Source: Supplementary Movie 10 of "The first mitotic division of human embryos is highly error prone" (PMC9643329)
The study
The authors film living human embryos, some donated to research and labelled with a fluorescent DNA marker, and compare them with clinical embryos filmed without labels during fertility treatment. They examine the timing and fidelity of the first mitotic divisions.

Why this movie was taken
It is an example from the clinical set, in which chromosomes cannot be seen and nuclear appearance serves as a proxy for how they segregated. One human treatment embryo (embryo 16) was filmed in the IVF clinic in an EmbryoScope time-lapse incubator. There is no dye, injected marker or experimental treatment; the grey levels are Hoffman modulation contrast in transmitted light. There is a single panel, labelled Well 6. Images were collected every 10 min; the clock at lower right gives hours, from 0.3 h to 49.9 h (297 frames). No scale bar is shown in the frames.

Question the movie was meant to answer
What can be seen of the nuclei in the embryo's cells (blastomeres) as it develops, in number and in size?

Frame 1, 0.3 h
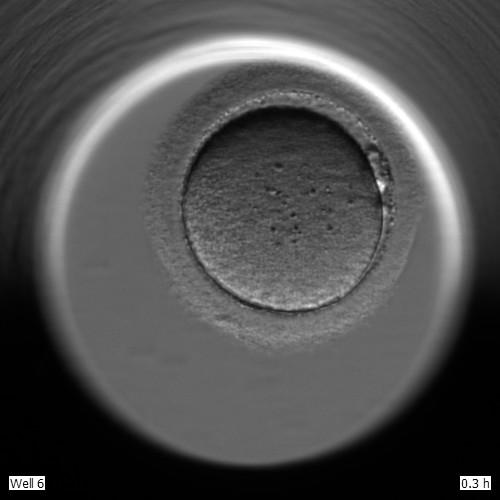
This is a single human egg cell at the very start of development, most likely just inseminated, before any nucleus has formed. One smooth, round cell lies inside the zona pellucida, the thick glycoprotein coat, and its cytoplasm is finely granular with scattered small inclusions, possibly lipid or refractile bodies. No pronucleus is visible, which fits an egg whose chromosomes are still condensed in or just leaving meiosis II. The irregular, fragmented material in the perivitelline space on one side is probably the first polar body, the discarded product of meiosis I; I cannot yet distinguish a second.

In human zygotes generally, sperm entry triggers the completion of meiosis, a second polar body is released, and maternal and paternal chromosomes are then enclosed in separate pronuclei. These grow, meet and break down for the first mitosis, after which each blastomere should rebuild one nucleus. Lacking a DNA marker, this embryo shows only nuclear outlines, through refractive differences. Additional or undersized nuclei would suggest that chromosomes were left behind or packaged separately, although they would not show which chromosomes or why. The experiment therefore follows how many nuclei each cell forms and how large they are as cleavage proceeds on maternal stores.

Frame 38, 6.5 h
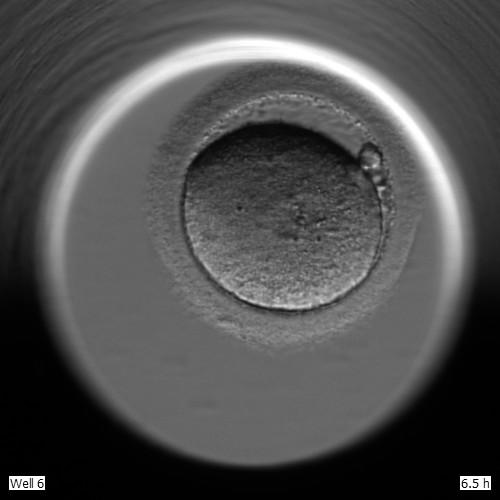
The egg has probably been activated and is finishing meiosis II, while its cytoplasm begins to reorganise ahead of pronucleus formation. By 2.4 h the polar body material beside it becomes bulkier, and a distinct rounded body sits against the egg's surface by 6.5 h. This would fit release of the second polar body, but the first is fragmented and could simply have rearranged, so I cannot count them.

From about 3.4 h the egg withdraws from the zona near this site, and by 6.5 h its surface there is flattened and the perivitelline space wider. Cortical contraction, with some fluid loss, is the likely cause. The scattered inclusions meanwhile gather, mainly after 3.4 h, into a loose cluster on the polar body side of the cell centre, leaving one isolated. In other mammalian zygotes, sperm-aster microtubules and dynein draw organelles inward; something similar probably acts here. No pronuclear outline is clear yet, so nuclear number and size remain open.

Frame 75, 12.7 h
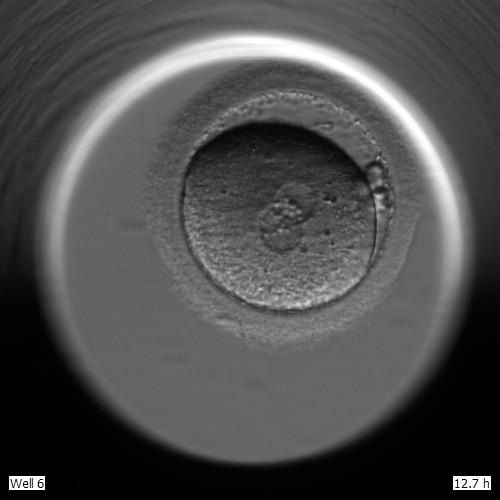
The zygote has built two pronuclei and is bringing them to its centre, so it has completed meiosis II and looks normally fertilised, with one parental genome probably in each. Two adjoining outlines are visible by 7.5 h, sharpen by 8.5 h, and have made a short shift from the polar body side to mid-cell by 12.7 h. They emerge already side by side where the earlier cluster lay, so some of those "inclusions" may have been nucleolar precursor bodies inside forming pronuclei. Sperm-aster microtubules and dynein probably drive the centring.

The two pronuclei polarise at different times. In the one nearer the polar bodies, nucleolar precursors already lie at the shared boundary by 8.5 h; in the other they stay scattered until about 10.7 h, and by 12.7 h crowd into the half facing its partner, leaving the outer half clear. In human zygotes studied elsewhere, chromosomes cluster at this contact zone with the nucleolar bodies (PMC12733754), which places both genomes ready for the first spindle; here DNA is invisible. The farther pronucleus widens by about a third between 9.5 and 12.7 h, roughly a doubling of volume if it is spherical, consistent with nuclear import. I see no third nucleus. The female pronucleus usually forms closer to the second polar body (PMC11989818), so the nearer one may be maternal, but I cannot tell.

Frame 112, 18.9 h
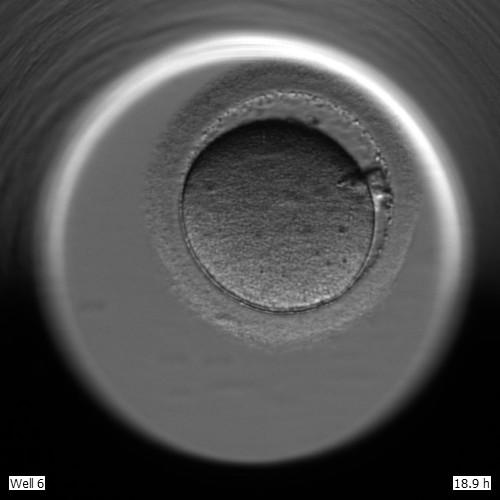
The zygote has entered its first mitosis: both pronuclear envelopes break down together within about ten minutes, between 18.4 and 18.5 h. Until then the pronuclei stay pressed together at mid-cell, enlarging slightly and sharpening in outline, which fits continued import during S and G2. By 18.4 h the one farther from the polar bodies is about a quarter of the zygote's width and somewhat broader than its partner. Their nucleolar precursors remain polarised at the interface, as a band in the farther pronucleus with its outer half clear.

At 18.5 h only a faint trace of the outlines is left, the precursors have gone with them, and by 18.9 h nothing remains. CDK1-cyclin B probably drove this by phosphorylating lamins, nuclear pores and nucleolar proteins, freeing the two genomes for spindle assembly. A focal shift is unlikely to explain it, as the cell edge stays sharp. The egg also loses its angular contour and rounds up, and its cytoplasm looks more uniform, consistent with mitotic remodelling of cortex and cytoskeleton.

A dark, puckered feature becomes prominent beside the polar bodies. It may be a cortical dimple or overlying polar body material; I would not call it a furrow yet. Chromosomes and spindle remain invisible.

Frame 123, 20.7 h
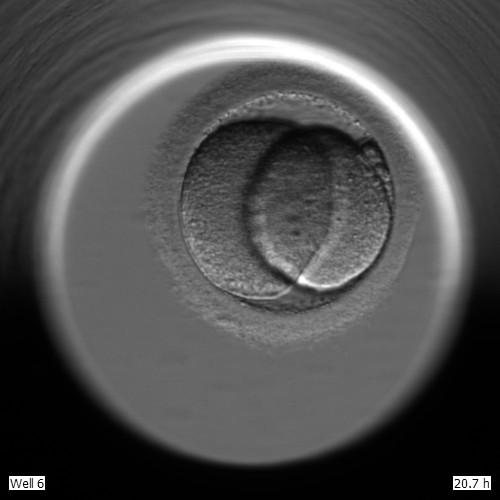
The zygote has completed its first mitosis and split into two blastomeres. It stays round and almost unchanged until about 19.7 h, presumably while the spindle assembles and aligns the invisible chromosomes. By 20.1 h its surface facing the wide perivitelline space begins to flatten, by 20.4 h it is shallowly indented, and by 20.6 h, one image later, two rounded cells have formed.

This slow preparation and fast cleavage fit a checkpoint-controlled mitosis: once anaphase begins, falling CDK1 activity and RhoA signalling from the spindle midzone probably drive an actomyosin ring. Division follows envelope breakdown by about 2 h, somewhat faster than the 2.6-3.1 h averages of one clinical series (PMC11989818).

The furrow starts away from the puckered feature beside the polar bodies, which fades by 20.4 h, so that feature was not a furrow. The blastomeres look broadly similar in size and overlap in depth; the lens-shaped middle is overlap, not a third cell. Neither shows a nucleus yet, as expected so soon after mitosis, so segregation cannot be judged.

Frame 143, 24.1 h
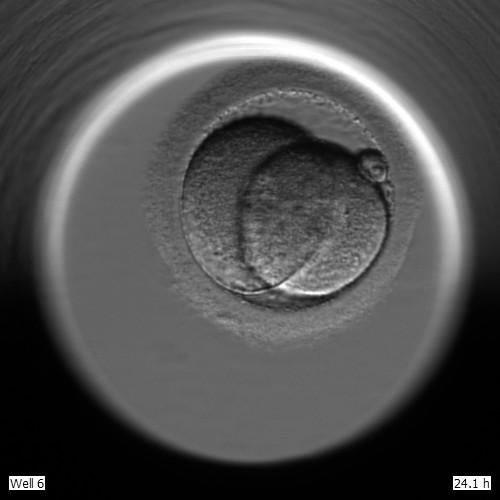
The two blastomeres have left mitosis and settled into interphase, and the first signs of rebuilt nuclei appear, though I cannot yet count them. From about 22.4 h a rounded, granular patch lies in the overlap near the polar-body-side cell's inner edge, and it keeps its place through 24.1 h. A fainter patch shows at the far side of the overlap around 22.4-22.9 h and then blurs. Both come about 2 h after cleavage, a plausible time for envelopes to enclose the chromosomes and begin expanding. Neither has a closed outline, and because the cells overlap in depth there, I cannot say which cell owns which patch. Granules near the sister cell's outer edge are more probably organelles.

The cells reposition mostly between 21.2 and 22.4 h, then hold still. The polar-body-side cell broadens in profile and slides further over its sister, probably as mitotic cortical tension relaxes, though rotation would look similar. Neither cleaves again; in human embryos generally, the second cycle lasts many hours, leaving time for nuclear growth and DNA replication.

From 22.4 h a distinct rounded polar body sits at this cell's shoulder, probably turned into clearer view by the shift rather than newly formed.

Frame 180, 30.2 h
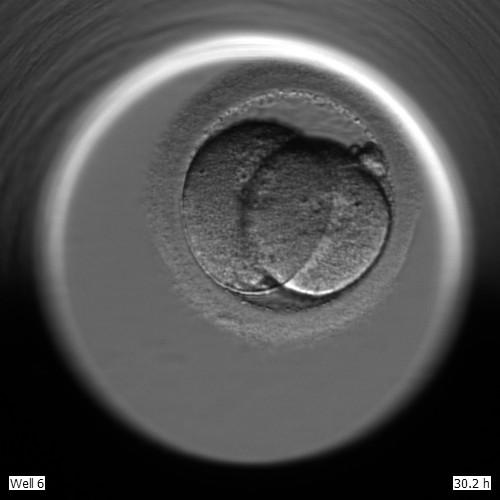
The two blastomeres remain in second-cycle interphase, and each now shows one patch that probably marks its nucleus. Neither cell rounds for mitosis nor cleaves, and their shapes and overlap barely change. The likely work is internal, with DNA replication and nuclear growth on maternal stores.

The rounded patch near the polar-body-side cell's inner edge persists throughout, with pale, ring-like spots from 26.1 h that would fit nucleolar precursors. From about 27.6 h it straddles that cell's inner outline, and by 30.2 h much of it lies outside, so it must belong to the sister cell. The second patch, at the far side of the overlap, holds a row of spots and by 29.7 h straddles the sister's outer outline, so it belongs to the polar-body-side cell. That gives one patch per blastomere, the first about a quarter of its cell's width. One nucleus in each cell is the simplest reading, but without sharp envelopes closely packed small nuclei or an organelle-rich zone are not excluded, and the nuclei cannot be sized well. Coarse pale granules at the sister's outer edge are probably organelles or vesicles.

Small dark granules also become more distinct in both cells. By 29.2 h the polar body has a small extra body beside it, probably from fragmentation or shifting of older debris.

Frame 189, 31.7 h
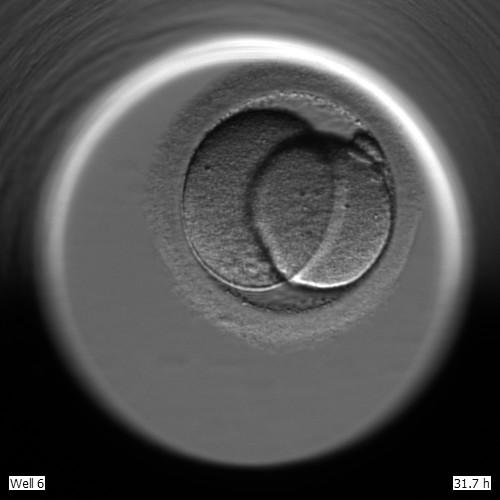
Both blastomeres leave the second interphase and enter mitosis, probably half an hour apart, although neither has begun to cleave. The patch assigned to the sister cell vanishes between 30.4 and 30.6 h, while the one assigned to the polar-body-side cell stays until 30.9 h and is gone by 31.1 h, leaving the cytoplasm much more even. Each cell's contour also becomes smoother and more sharply bounded. This resembles the change at the first mitosis, and CDK1 activation could explain it by breaking down nuclear envelopes, dispersing clustered organelles and raising cortical tension. The timing, about 10 h after first cleavage, fits a human second cycle.

The cells also shift, and the polar body is reshaped into a flatter wedge against the zona by 31.1 h, so rotation or focus may contribute. Several dark granules stay recognisable, and the two patches go at different times, both arguing against a focal change alone.

A separate group of pale granules near the sister cell's outer edge persists and includes a small ring. It is far smaller than a pronucleus and outlasts the main patch, so it is more likely a vacuole or vesicle than the cell's nucleus, although a small nucleus is not excluded.

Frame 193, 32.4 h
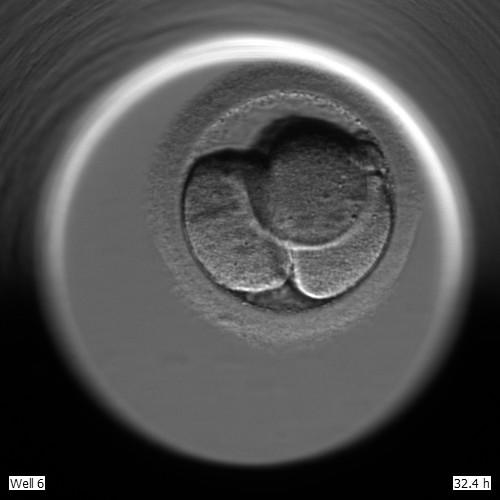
The embryo has entered its second round of cleavage, but out of step: the sister cell has divided while the polar-body-side cell has not clearly done so, giving what looks like a three-cell embryo. The sister cell is nearly unchanged until 31.9 h. Its surface facing the perivitelline space flattens by 32.1 h, and by 32.2 h a deep cleft separates two daughters. One stays beside the zona, and the other rounds up across the polar-body-side cell, whose outline continues around and beneath it. Overlap in depth makes volumes hard to compare.

This abrupt split, about 11.5 h after first cleavage, supports the earlier reading that this cell was in mitosis. Actomyosin contraction after anaphase probably drives it. Human two-cell blastomeres often divide slightly apart, so this lag alone does not imply an error.

The small ring loses definition by 32.1 h, and only coarse pale granules remain nearby at 32.2 h, so its identity is unresolved. No daughter nucleus is visible yet, so segregation cannot be judged.

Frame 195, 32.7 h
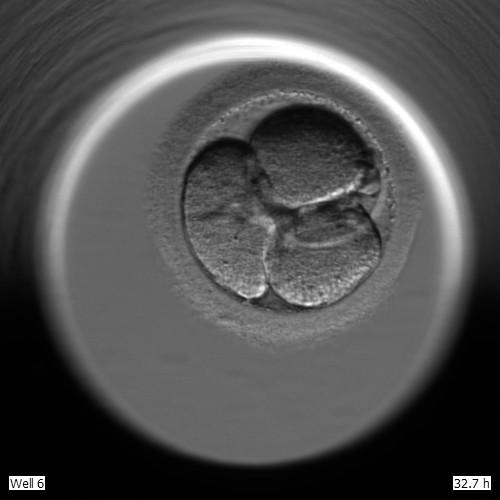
The embryo completes its second round of cleavage, as the polar-body-side cell most likely divides about half an hour after its sister. At 32.6 h the cortex beside the polar body notches inward and this cell draws away from the zona there. By 32.7 h a sharp new boundary runs inward from that notch, below the large round cell, and the lower cell has its own rounded upper edge. An old curved edge remains inside the lower cell, enclosing a lens-shaped zone.

An actomyosin furrow in the remaining undivided blastomere explains all of this: the lower daughter has rounded up, and the lens is where a partly hidden sister overlaps it, giving four cells. The half-hour lag matches the order in which the two presumed nuclei were lost, so each cell takes about 1.6 h from that loss to cleavage. Rolling of the round cell over its neighbour may contribute, since the polar body also shifts along the zona into the cleft, and only three cells have complete outlines.

The lens is therefore probably overlap rather than a nucleus, and no closed nuclear envelope is resolved, so segregation still cannot be judged.

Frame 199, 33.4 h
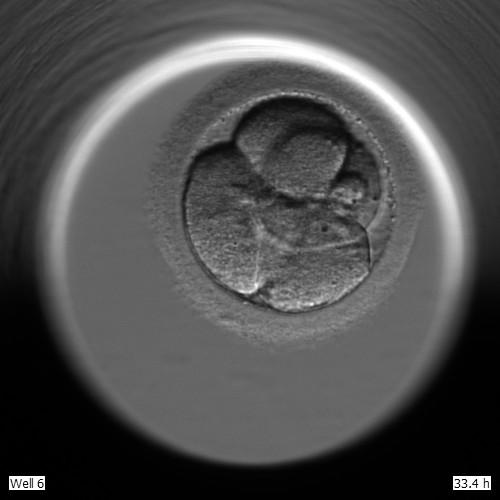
The embryo is probably settling into a four-cell arrangement as its new daughters leave mitosis and reposition. Within the outline of the large round cell, a second, smaller rounded contour appears faintly by 32.9–33.1 h and is distinct by 33.4 h, leaving a crescent of cytoplasm beside it. This fits two cells partly stacked in depth, now sliding out of register, and the lens-shaped zone below could be the rest of the deeper one. It favours a completed division over rolling alone, though a fold or furrow seen obliquely could look similar.

The two lower cells meanwhile press together: the cleft between them narrows and their boundary softens, probably because mitotic cortical tension is falling and adhesion broadens contact. The round cell draws away from the zona near the polar body, whose granular material fills the gap.

A dark granule with a slightly pale surround sits in the lens by 33.4 h. Without a closed envelope, I would not call it a nucleus, so nuclear number and size remain unreadable this soon after cleavage.

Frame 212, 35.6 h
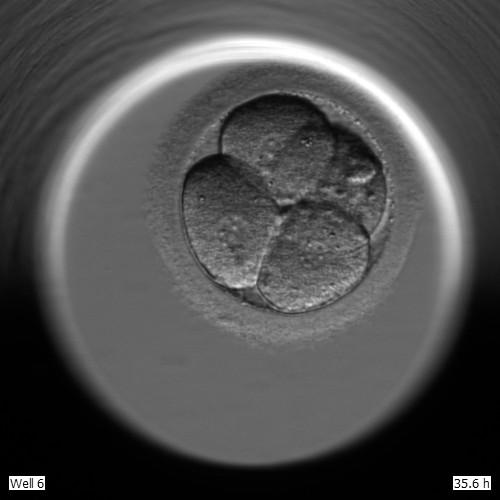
The embryo is now most likely at the four-cell stage, and its cells are re-entering interphase and beginning to rebuild nuclei. The small rounded contour inside the upper cell becomes the edge of its overlap with a deeper cell, which extends beneath the polar body material toward the zona. This supports a completed second division and suggests that the earlier lens was also overlap.

Packing changes before it stabilises: one lower cell spreads across its neighbour by 34.1 h, then withdraws, and by 35.2 h they share a straight boundary meeting the upper cell at a junction. Falling mitotic tension and growing adhesion could drive this.

From about 34.4 h, pale, ring-like spots gather in the upper cell, and by 35.2 h in both lower cells. At 2–3 h after cleavage, they could be nucleolar precursors within reforming nuclei, several small nuclei, or vesicles. The lower cell's cluster forms a roughly round patch by 35.6 h, but no envelope is clear enough to count or size nuclei.

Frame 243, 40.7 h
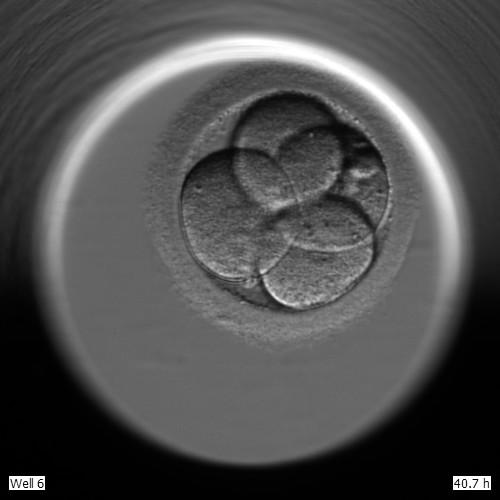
The embryo holds at four cells in third-cycle interphase, and one blastomere gives a good sign of a rebuilt nucleus before probably losing it on entry to mitosis. In the lower cell farther from the polar body, the pale spots noted earlier stay near the cell centre from 36.4 to 39.1 h, within a faint rounded area. By 39.9 h they are a compact group around one large spot. This persistence favours nucleolar precursors in a nucleus, perhaps merging, over scattered vesicles, though the envelope is too faint to size or to exclude several small nuclei.

The spots fade from about 40.4 h and are gone by 40.7 h. A granule near the same cell's edge stays just as sharp, so loss of focus is an unlikely cause. The cell's contour meanwhile becomes a smooth arc crossing both neighbours, as a rounding cell's would. Nuclear envelope breakdown is therefore the better explanation, although displacement of the nucleus in depth is possible.

The cells also settle into overlapping, roughly tetrahedral packing, and clear arcs now support the fourth, deeper cell beneath the polar body material. Adhesion and cortical tension probably drive this. Nuclei in the other three cells remain uncounted, so segregation cannot be judged.

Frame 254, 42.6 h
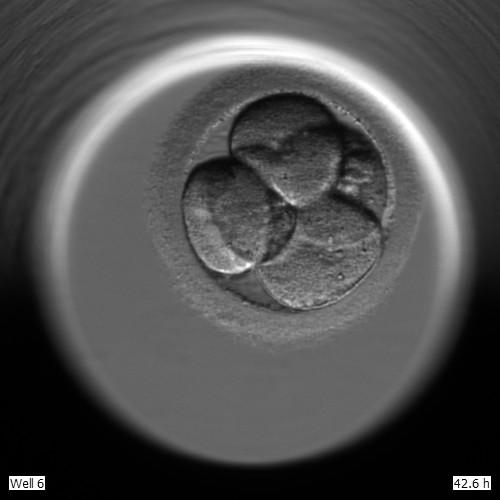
The embryo has begun its third round of cleavage. The lower cell farther from the polar body has most likely divided, giving about five cells. It stays broad, smooth and almost unchanged until 42.1 h. By 42.2 h its edge over the upper cell is lost, and by 42.6 h it has pulled back and contains two overlapping contours, with a pale crescent on one side and a darker lens on the other. Two daughters stacked in depth explain this better than retraction alone, although an incomplete furrow seen obliquely is possible. Actomyosin contraction after anaphase probably drives the fast change.

This is the cell whose group of spots vanished by 40.7 h. Cleavage about two hours later resembles the first mitosis, which strengthens the reading of that loss as nuclear envelope breakdown. The smooth, bulging outline held in between was then probably mitotic rounding.

The lower neighbour spreads into the vacated space, while no other cell clearly divides. No daughter nucleus is resolved, so segregation still cannot be judged.

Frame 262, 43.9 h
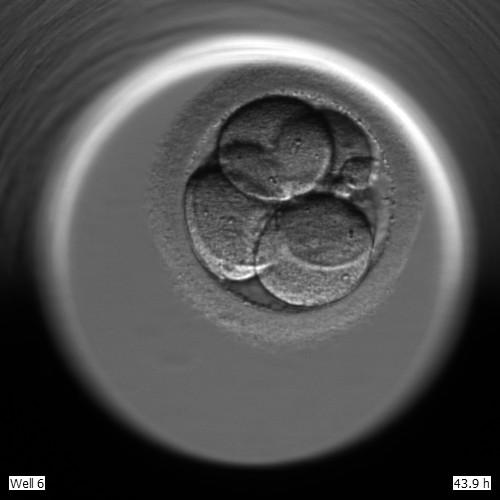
The embryo is still in its third round of cleavage, and the deeper cell beneath the polar body may now be dividing. Between 43.7 and 43.9 h it abruptly leaves the zona beside the polar body. One rounded contour now lies partly under the upper cell, while the overlap in the lower cell nearer the polar body becomes a well-defined oval. A furrow between them would explain both, with polar body material caught in the gap. Retraction and rolling could look similar.

Before this, the upper cell rounds out over its neighbour from 42.7 to 43.2 h, and the lower cell near the polar body rounds and crosses its neighbour by 43.7 h, probably through cortical tension and adhesion changes.

The presumed daughters of the lower cell farther from the polar body flatten together. The lens between them stays visible past 43.0 h and narrows to a strip against the neighbouring cell by 43.6 h. The crescent thins but does not disappear, as expected if two cells remain stacked, so the division I inferred stands. Isolated granules sharpen, yet no nuclear envelope appears.

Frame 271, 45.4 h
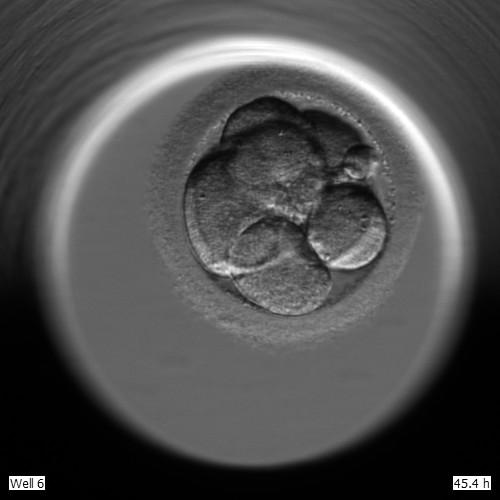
The embryo's third round of cleavage is now in full swing, and two more blastomeres divide in turn. The upper cell stays smooth and round until 44.6 h, then by 44.7 h has split into a cap against the zona and a rounded daughter overlapping it. The lower cell nearer the polar body begins to constrict at 45.2 h and by 45.4 h has separated into one daughter beside the polar body and another against the zona opposite. The rounding of both cells in my last note was therefore probably mitotic rounding.

The embryo now has at least six cells, probably seven or eight if the overlapped cells have also divided. The roughly three-hour spread suggests independently timed cell cycles, and such lags are common in human embryos.

The first cell to divide in this round is already back in interphase: from about 44.1 h pale spots gather in one of its daughters, within a faint rounded patch. This is probably a nucleus re-forming about 1.5 h after cleavage, but its outline is too weak to count or size.

From 44.9 h, coarse, puckered material appears where the inner cells meet; it could be small fragments, cortical blebbing or displaced debris. The small lens low in the embryo is probably overlap. No nucleus is resolved in the other daughters, so segregation remains unreadable.

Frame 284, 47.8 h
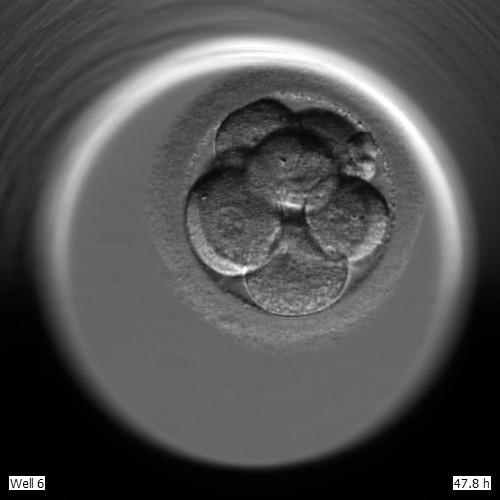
The embryo finishes this burst of cleavage, repacks its blastomeres, and clearly shows a rebuilt nucleus. Between 45.4 and 46.1 h the upper cap loses its separate profile and the upper cells form one flattened shoulder; by 46.4 h cap and central cell are distinct again. Rolling and mitotic softening probably explain this, though a furrow that regressed and re-formed is not excluded. The lower cell broadens meanwhile, and the small lens disappears, as expected of overlap.

From 46.4 h positions barely change, suggesting interphase. The puckered material at the inner junction has cleared, leaving a small gap between cells, so it was probably transient cortical activity or debris. Six cells are plain. A pale crescent with a sharp inner edge flanks each of the two cells beside the gap, as if another cell lay beneath each, so eight is the likely count.

From about 46.9 h the large blastomere opposite the polar bodies contains a single faint, round outline near its centre, about a third of the cell's width and still present at 47.8 h. This is probably its nucleus, as import re-expands the envelope. Its neighbour across the gap has only ill-defined granular texture, so sizes cannot be compared and normal segregation remains unproven.

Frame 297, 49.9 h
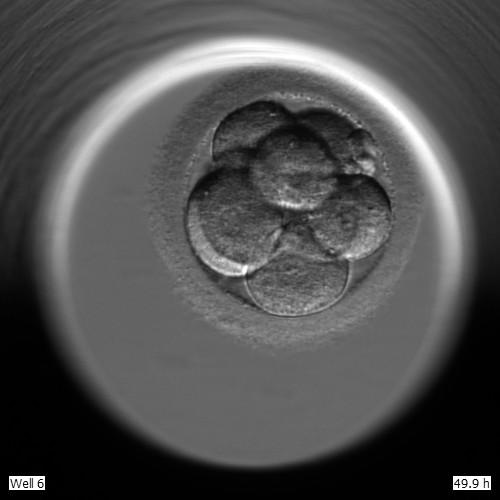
The embryo stays in interphase to the end of the recording, with nuclear rebuilding becoming visible in a second blastomere. In the cell nearer the polar body, across the gap from the one whose nucleus appeared earlier, loose granular texture resolves by 49.6-49.9 h into a round outline with a distinct central body. This is probably a nucleus with one large nucleolar precursor. The innermost ring could be that body alone, so I would not call the nucleus undersized.

The first nucleus persists. Its outline blurs from 48.4 to about 48.9 h, but spots then show at the same place, and by 49.6 h they lie within a rounded patch matching the earlier outline. Its cell neither rounds nor divides, so this was probably a small drift in focus rather than envelope breakdown, and the spots would fit nucleolar precursors.

The central cell rounds slightly and the gap beneath it narrows, mainly after 48.9 h, probably through cortical tension and adhesion rather than compaction, as cell outlines remain distinct. Six cells are still plain, with the crescents still suggesting eight. No cell shows convincing multiple nuclei, but most nuclei are unseen, so normal segregation remains unproven.

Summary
The embryo develops from one activated egg to at least six cells, probably eight, partitioning its cytoplasm on maternal stores while nuclei form, break down and re-form. Two adjoining pronuclei are visible by 7.5 h. They reach mid-cell by 12.7 h, probably drawn by sperm-aster microtubules and dynein, and the better-seen one widens by about half from 9.5 to 18.4 h. Their envelopes break down together between 18.4 and 18.5 h, and the zygote cleaves at 20.4-20.6 h. Known CDK1 and actomyosin control would explain this slow preparation and fast cleavage.

The two blastomeres last about 11.6 h before one divides at 32.2 h, close to the 11.4 h median of another clinical series (PMC4506544). The other most likely divides at 32.6-32.7 h, giving four cells. A third round starts near 42.2-42.6 h in one lower cell. The upper cell follows by 44.7 h and another lower cell by 45.4 h, with a probable further division of the deeper cell near 43.9 h. The cells then repack without obvious compaction, and nuclei become visible in two of them at 46.9-49.9 h.

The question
The movie answers it partly. The zygote clearly has two pronuclei and no visible third nucleus; just before breakdown the larger is about a quarter of the zygote's width and its partner slightly narrower. At two cells, one patch with ring-like spots appears in each blastomere (from 22.4 h, assigned to its cell by 27.6-30.2 h), the clearer one about a quarter of its cell's width. The authors list this embryo as mononucleated at the two-cell stage. The frames fit that, but they do not resolve an envelope, so I could not reach it from the images alone. At four cells, one blastomere probably shows a nucleus (36.4-40.4 h), without a measurable envelope. After the third round, one cell shows a single probable nucleus about a third of its width (from 46.9 h, still present at the end), and a second an outline with a central body (49.6-49.9 h). I see no micronucleus or clear multinucleation, but most later nuclei are unseen, and nuclear appearance cannot show which chromosomes each cell received.

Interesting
First, nucleolar precursors crowd toward the pronuclear interface, in one pronucleus by 8.5 h and in the other by 12.7 h, and stay there until breakdown. In other human zygotes chromosomes cluster at this contact zone (PMC12733754), which helps unite the genomes. I am confident of the polarity but not of the DNA position. Live DNA and centrosome labels in research zygotes could test it, relating polarity to segregation errors.

Second, nuclear features vanish 1.5-2.2 h before each cleavage that could be timed: about 2 h at the first, about 1.6 h in each two-cell blastomere, and about 2 h in one third-round cell. At two cells the nuclei go in the same order, and with the same half-hour lag, as the cells later divide. This could mean mitosis stays long through early cleavage and that division timing is set by mitotic entry. Only the first interval rests on clear envelopes. Labelled lamin or an import reporter, with denser focal planes, would measure it.

Third, visible cleavages spread over about three hours in the third round, against about half an hour in the second. Cell-cycle length may diverge between lineages, through cytoplasmic inheritance, replication stress or delayed mitosis. The spread is fairly secure but lineages are not, because cells overlap. Three-dimensional tracking with replication and DNA reporters could separate these causes.

